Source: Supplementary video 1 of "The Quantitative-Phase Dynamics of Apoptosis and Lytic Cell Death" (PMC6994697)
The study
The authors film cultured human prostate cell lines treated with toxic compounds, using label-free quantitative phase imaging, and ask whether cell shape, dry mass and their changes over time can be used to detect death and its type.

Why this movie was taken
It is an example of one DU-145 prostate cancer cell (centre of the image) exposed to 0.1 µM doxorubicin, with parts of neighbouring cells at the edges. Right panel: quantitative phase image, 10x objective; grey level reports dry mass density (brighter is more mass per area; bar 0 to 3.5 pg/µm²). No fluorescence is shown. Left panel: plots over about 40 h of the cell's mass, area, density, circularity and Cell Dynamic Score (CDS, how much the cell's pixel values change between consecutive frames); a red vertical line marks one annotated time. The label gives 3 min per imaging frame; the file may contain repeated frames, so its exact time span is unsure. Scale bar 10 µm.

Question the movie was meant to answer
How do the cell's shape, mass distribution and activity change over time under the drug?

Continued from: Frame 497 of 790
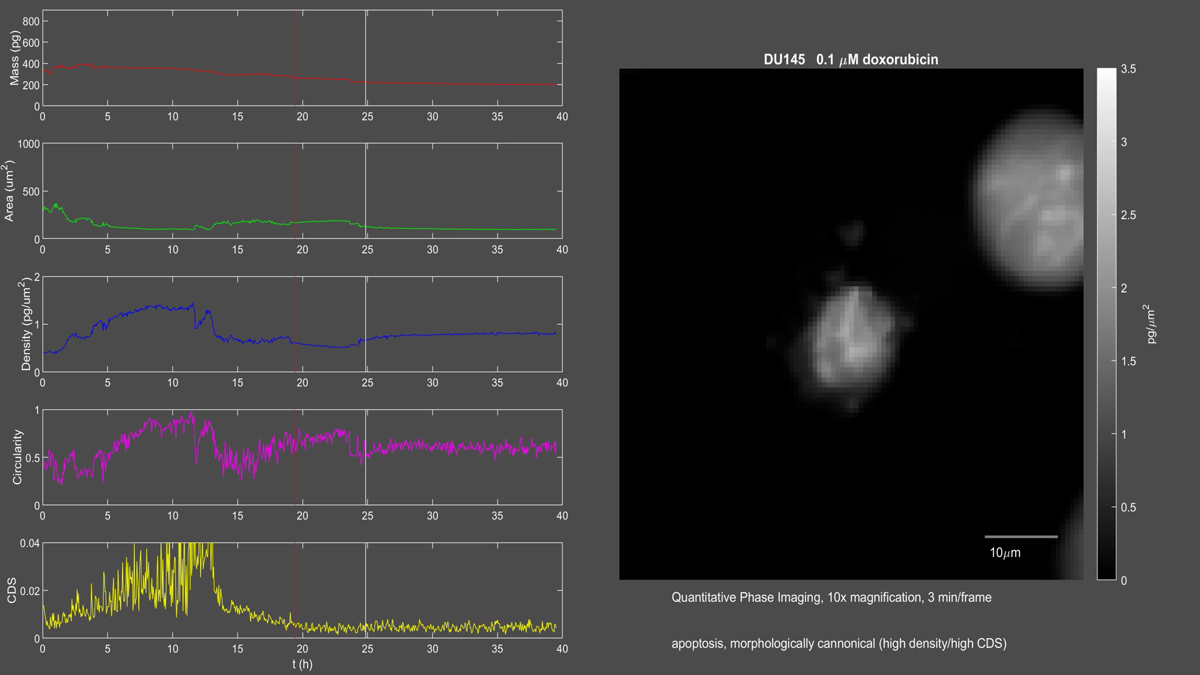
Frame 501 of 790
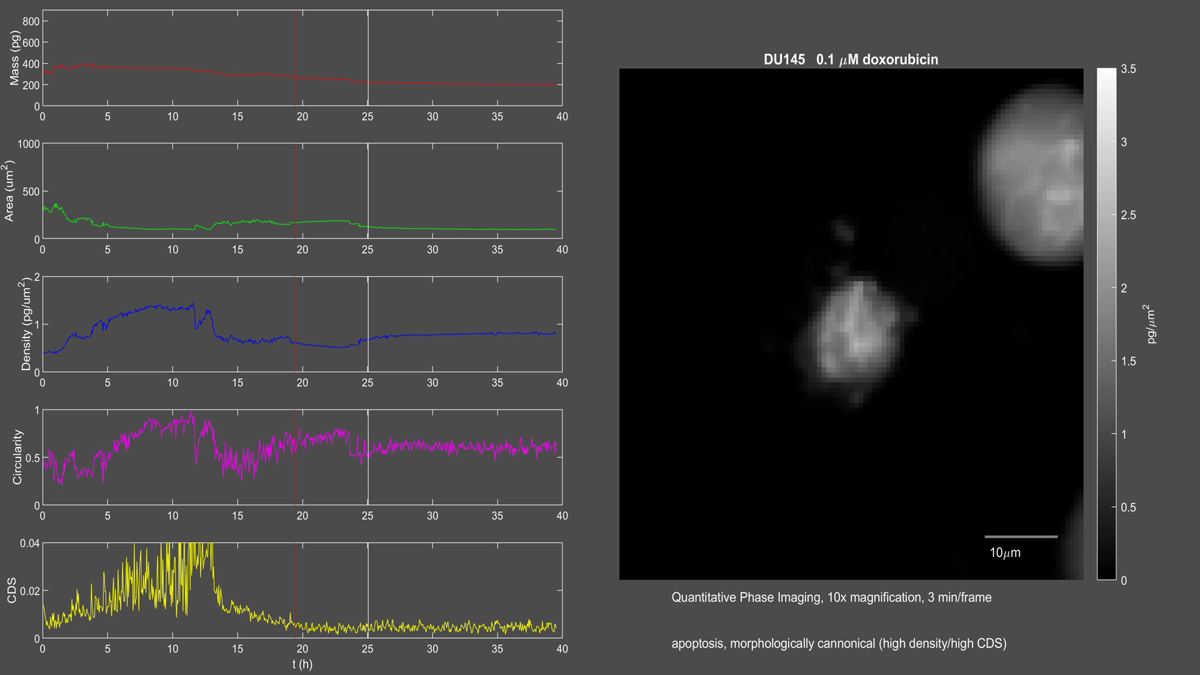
The dead cell is unchanged over these roughly 12 minutes. Its core keeps the same ridges and ragged outline, mass holds near 220 pg and CDS stays at its floor, so nothing suggests renewed contraction or swelling. That persistence supports an inert, poorly soluble residue, perhaps held together by cross-linked protein. The small fragment beside the core shifts and changes outline slightly, probably tumbling passively, while the bodies closest to the core stay in place, as if still stuck to it or tethered by unresolved membrane.

The neighbour, by contrast, slides about 2–3 µm relative to the core, away from its lower side, and remains round and smooth-edged. Its dense spots travel largely with it, so this is mostly movement of the whole cell. Since it had earlier drifted closer, it is probably only loosely attached; small fluid currents could move it, and the motion alone does not show that it is alive.

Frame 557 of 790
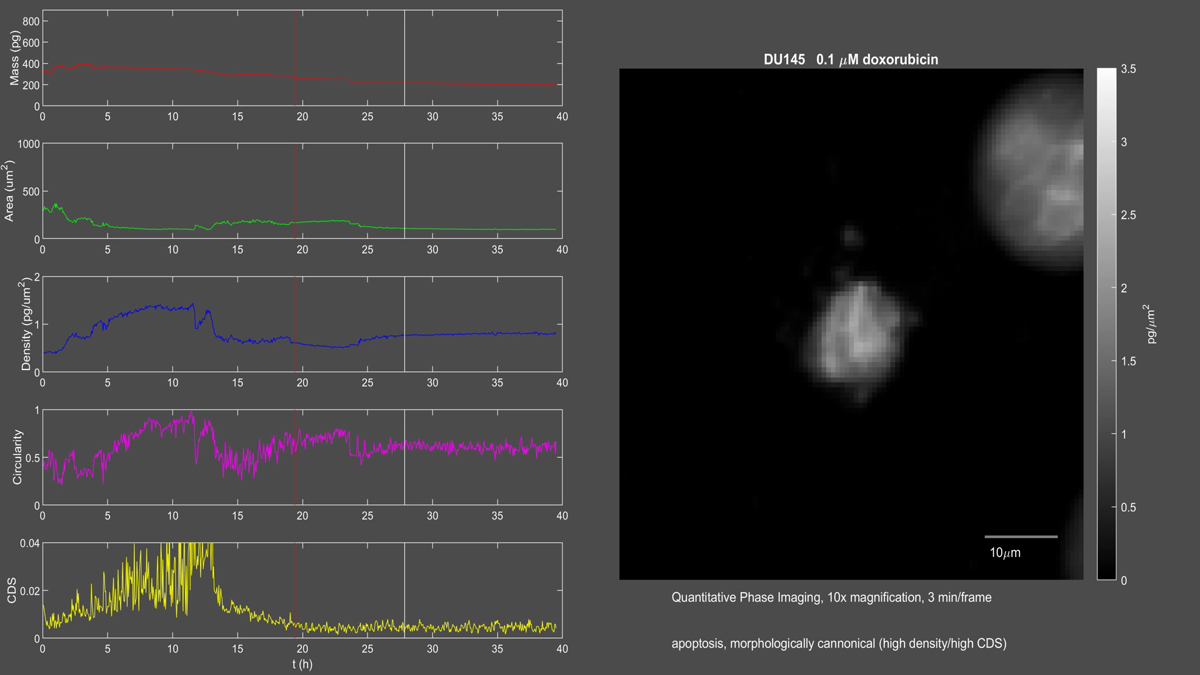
The dead DU-145 cell stays an inert core for nearly three more hours, while its large neighbour goes on swelling. The core keeps its ridges and CDS stays at its floor. The faint material along its lower flank thins, the ghost of the upper balloon fades out by about 27.5 h, and mass stays close to flat as area edges down and density edges up to about 0.75 pg/µm². The residue is therefore losing its last dim fringe, not condensing again.

The neighbour, already widening since about 15 h, grows from roughly 25 to 27 µm as its mass density falls by about a fifth, and its outer zone and a cap along its upper margin become pale around denser contents. Water entering faster than ion pumps can remove it would dilute the contents this way, so this may be lysis without the fragmentation seen in the central cell. In the authors' companion example of lytic death under the same drug, a rounded DU-145 cell likewise swells and pales around a persistent dense body with low CDS. Flattening could look similar, and because the cell is cut off by the field edge, its total mass cannot show whether protein has leaked.

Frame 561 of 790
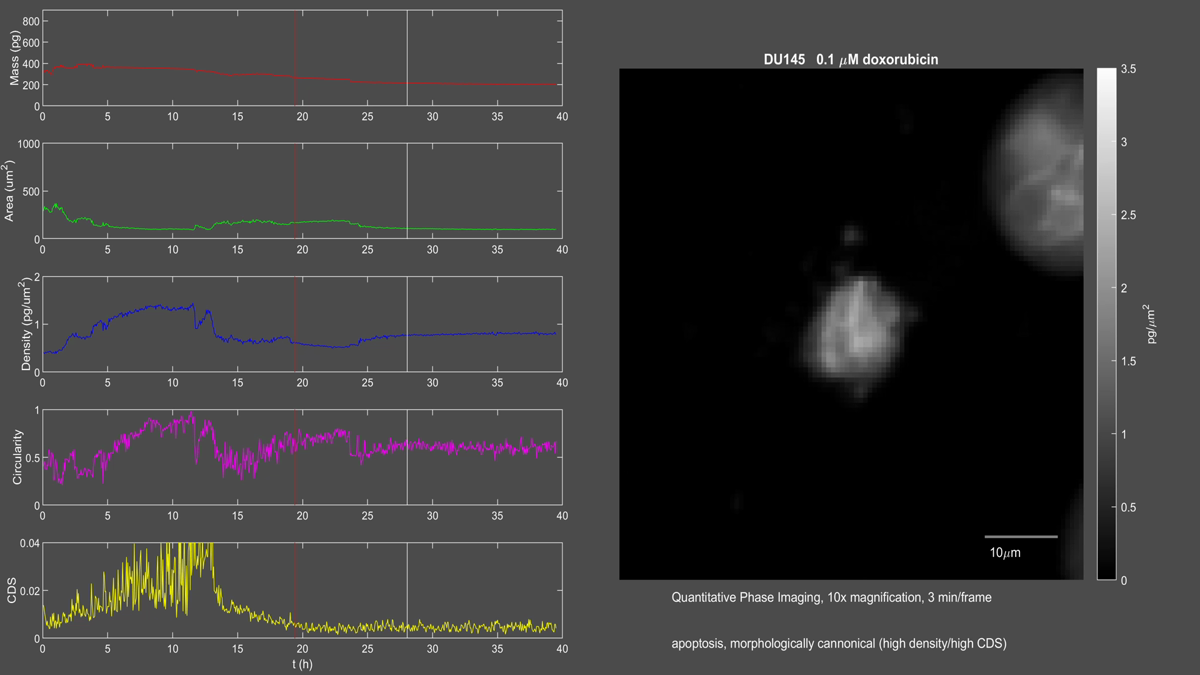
The large neighbour shifts by roughly 1.5–2 µm, partly out of view, over about 12 minutes, carrying its interior with it, while the dead DU-145 cell stays inert. Its dense curved band, denser patch and paler rounded pocket were already faintly present in the preceding hours. They now stand out more sharply, but keep their arrangement, so the cell has mainly moved, with at most a small tilt, and has not rebuilt its contents. Its outermost cytoplasm looks paler, which continues the slow dilution and would sharpen the denser structures inside. The pocket could be a fluid-filled vacuole or simply a region between dense structures such as the nucleus; no label separates these. A round cell that has lost most adhesions would be moved this easily, whether alive or dead. No balloon or rupture appears, so the movement does not establish lysis.

The central core keeps its ridges and attached bodies, with mass flat and CDS at its floor. It barely moves, so the shift belongs to the neighbour and not to the view.

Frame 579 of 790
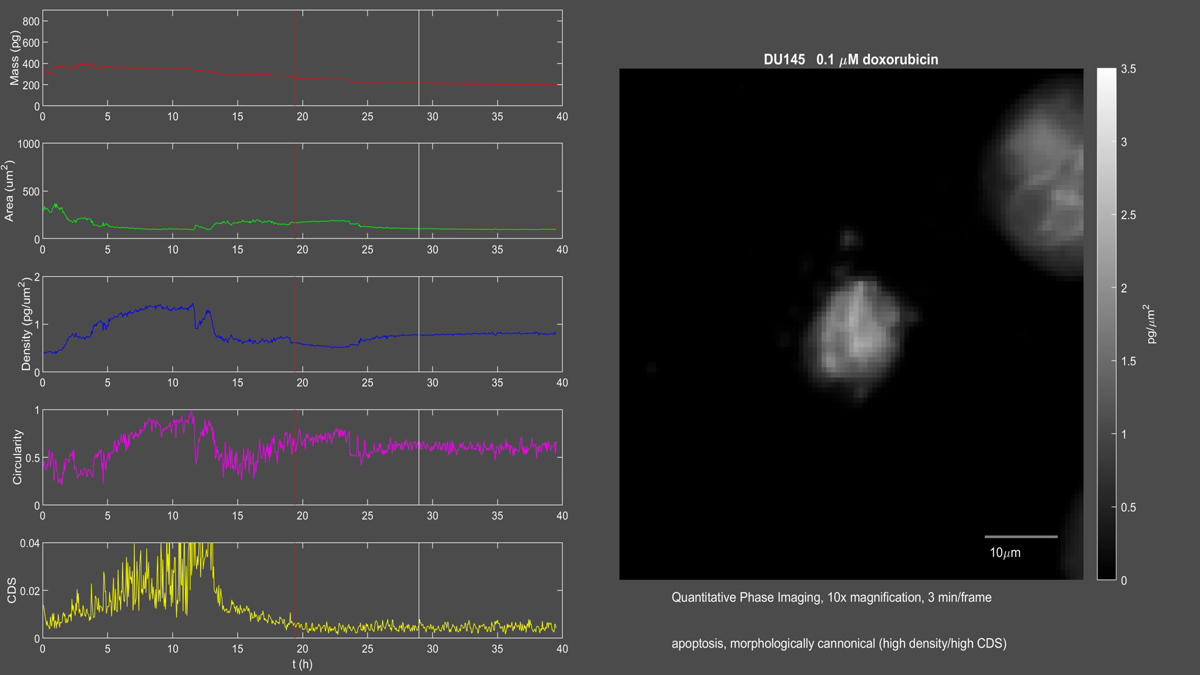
The dead DU-145 cell stays inert for nearly another hour, while its large neighbour settles after its brief shift. By about 29 h the core keeps its main dense ridges and attached bodies. Mass, area and density are almost flat and CDS stays at its floor, so little soluble material is probably left to leak.

The neighbour keeps its dense curved band, denser patch and paler pocket in the same arrangement, so it is not rolling continuously. Its outer cytoplasm becomes slightly paler while its width stays near 28 µm, so the earlier widening has slowed or stopped. Dilution at the rim without further widening could mean that some protein is now leaving the cell, but a small tilt or flattening would look the same. No balloon or rupture appears, so its lysis remains unproven.

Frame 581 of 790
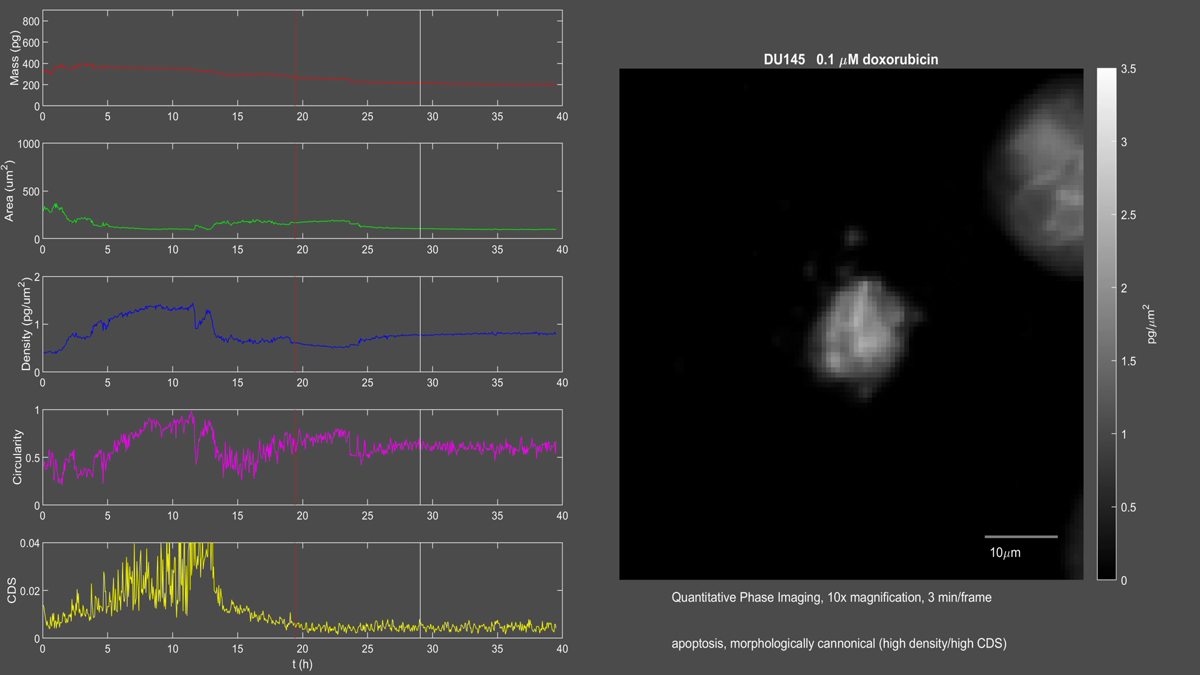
The system does not visibly change over these roughly 6 minutes, just past 29 h. The dead DU-145 core keeps its dense ridges and its small attached bodies, with mass, area and density flat and CDS at its floor, as expected of an insoluble residue with no working cortex or ion pumps.

The core, its satellite fragments and the neighbour all move the same way by about half a micrometre or less, so this is probably a shift of the view, not cell movement. One faint fragment beside the core becomes slightly clearer, which fits passive tumbling or a small focus change, not new blebbing.

The neighbour keeps its dense curved band, paler pocket and smooth margin. Edge displacements of half a micrometre are no larger than this shared shift, so they cannot be read as swelling unless the core stays put.

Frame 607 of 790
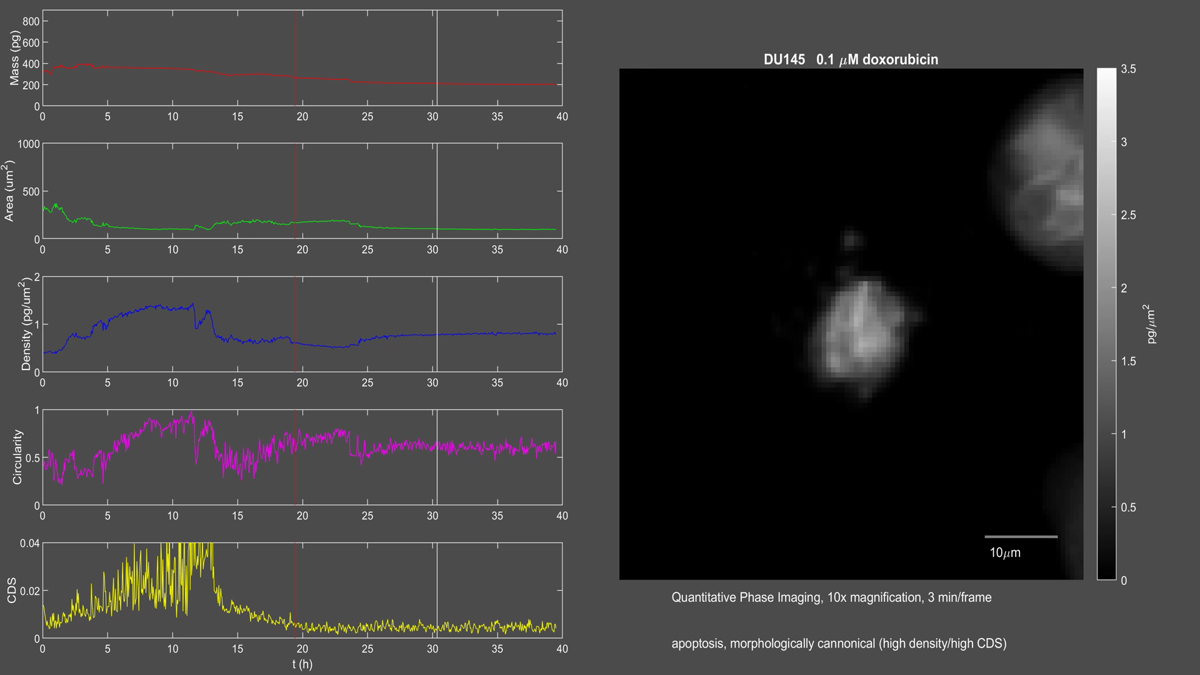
A second neighbouring cell, on the same side as the large neighbour and until now a steady crescent at the field edge, throws out a smooth, rounded, dilute dome while the dead DU-145 core stays inert. The crescent edges forward by less than 1 µm up to about 30.1 h. The dome then bulges out above it and advances about 2 µm in roughly 12 minutes, by 30.35 h. Its dry mass density is only about 0.2 pg/µm², about half that of the densest visible part of the cell behind it and similar to the central cell's balloons when they were young. It is therefore probably membrane lifted by entering water as this cell begins to fail, although a large bleb driven by cortical contraction could start the same way. Its smooth outline does not look like a crawling lamella.

The core keeps its ridges and attached bodies, with mass, area and density flat and CDS at its floor; the nearest small fragments only jiggle.

The large neighbour keeps its dense band and paler pocket, but its near edge draws back by about 0.5–1 µm while the core stays put. That is a slight movement out of view, and it gives no support to continued swelling.

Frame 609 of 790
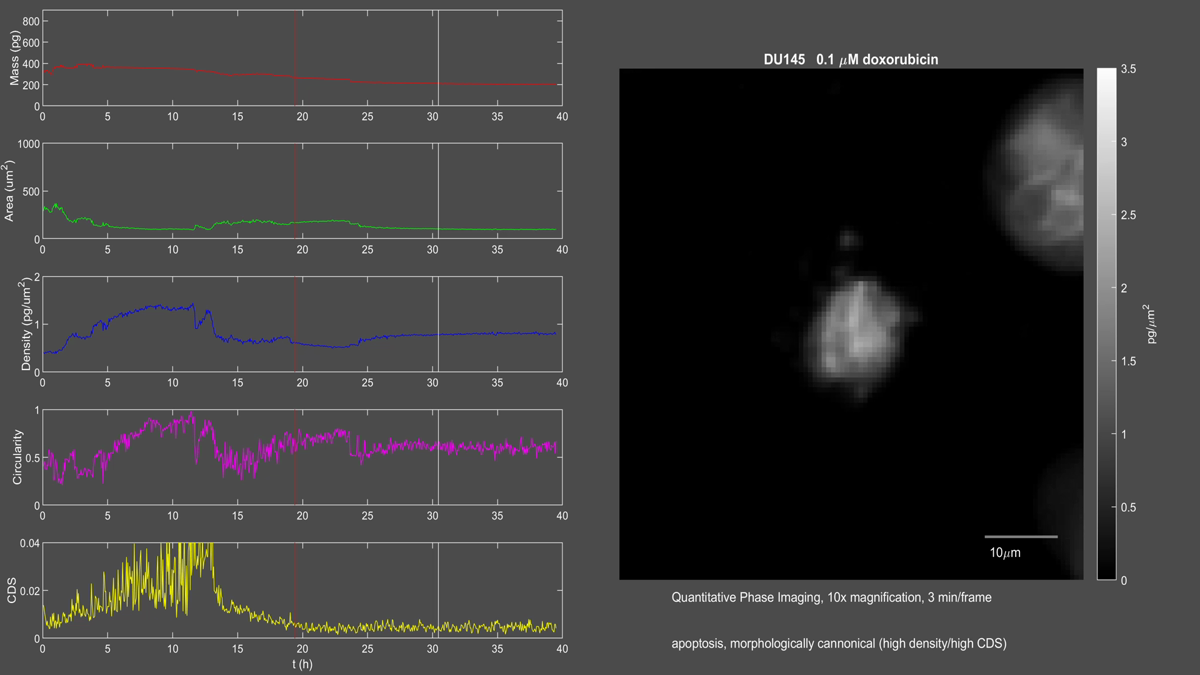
The second neighbour's dilute dome goes on expanding over these roughly 6 minutes, at about 30.4 h. Its edge moves inward by about 1.1 µm, twice the half-micrometre shift that the core, its fragments and the large neighbour all share, and it spreads down over the denser part of the cell. The net advance of about half a micrometre in 6 minutes keeps the fast pace of its start, and the edge stays smooth. That supports pressure-driven lifting of membrane, by water entry or by cortical contraction, and shows that the move is not just a shift of the view.

The dead DU-145 core keeps the same dense ridges, lower knob and attached bodies, with mass, area and density flat and CDS at its floor, as expected of an insoluble residue with no working cortex or ion pumps.

The large neighbour keeps its dense band and paler pocket. Its near edge comes back into view by about the shared shift, so its recent slight withdrawal probably was not a cell response.

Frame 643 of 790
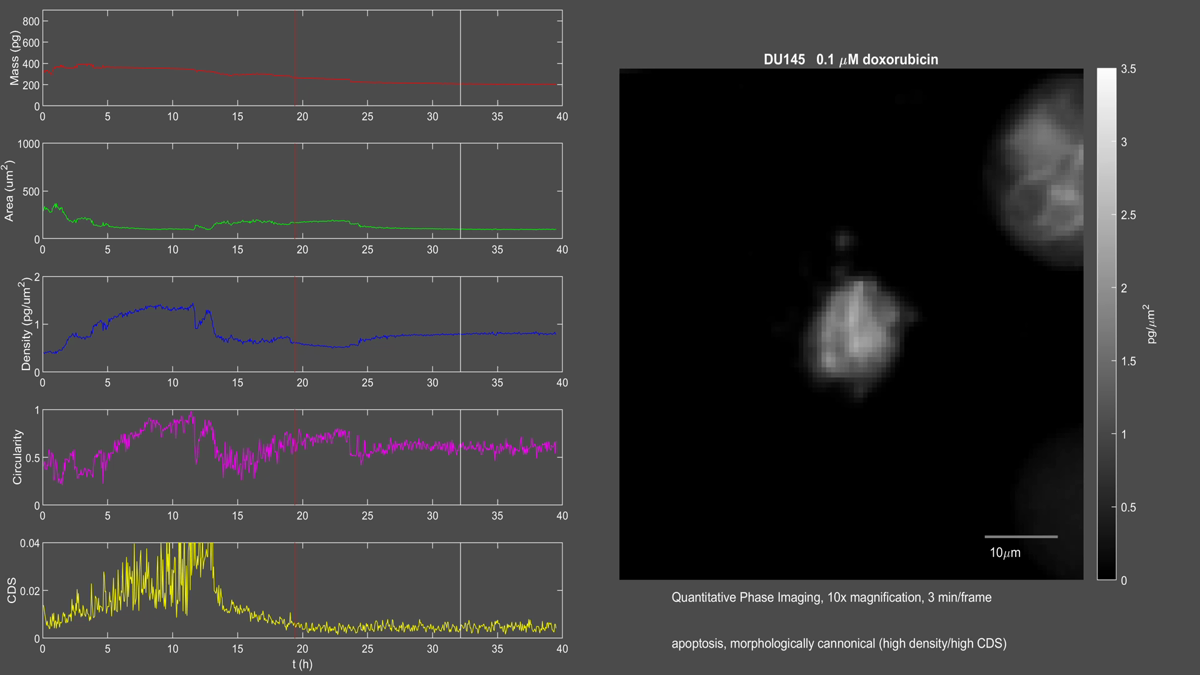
The second neighbouring cell's dilute dome finishes its expansion and comes to rest, which strengthens the case for osmotic ballooning. From about 30.4 h its rounded margin moves inward by roughly 3 µm, about 2 µm of it in the first half hour, then slows and stops by about 32 h. The denser part of the cell that bordered it is no longer visible. The dead DU-145 core and the large neighbour hardly move, so a shift of the view cannot explain it. Fast growth that decelerates to a plateau is what slack membrane filling with water would do, and it argues against steady drift of an already swollen cell. The dome stays very low in dry mass, about 0.25 pg/µm², with no ruffles or fingers at its edge, and it does not retract as a contractile bleb would within minutes. The rest of the cell is hidden.

The large neighbour keeps its size, and its dense band still outlines the rounded pale pocket. That persistence fits a stable compartment such as a vacuole, but does not prove one.

The DU-145 core keeps its ridges and attached bodies, with mass, area and density flat and CDS at its floor. The small body above it shifts by only about half a micrometre, probably passively.

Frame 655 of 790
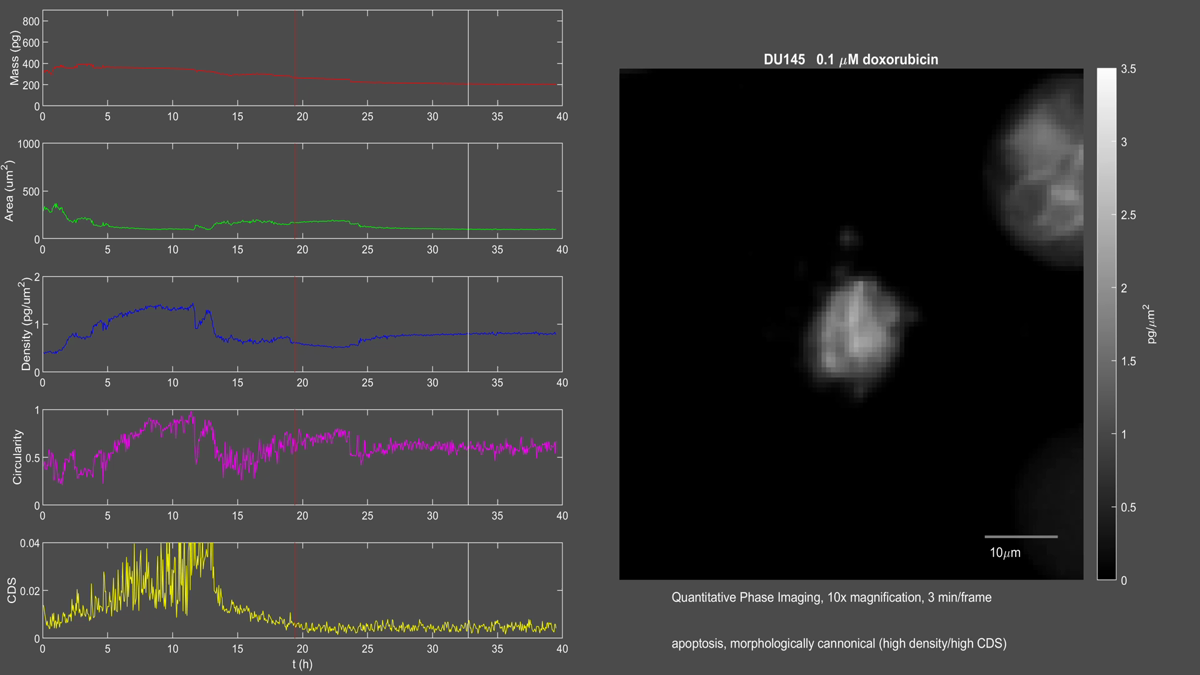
The dead DU-145 cell and both neighbours show no clear change over these roughly 36 minutes, to about 32.8 h. The core keeps its dense ridges, lower knob and side body, with mass, area and density flat and CDS at its floor, as expected of an insoluble residue with no working cortex. The small body above it only jitters by about half a micrometre, so it is probably loosely tethered and moved passively.

The second neighbour's dilute dome stays smooth and in view and holds its position to within about 0.5–1 µm. It had already slowed to a stop, so this is a plateau: water entry is probably balanced by a membrane that has run out of slack, or by solute leaking out. It neither retracts steadily nor ruffles, so an active lamella remains the less likely reading.

The large neighbour's band and pale pocket also persist, with no rupture.

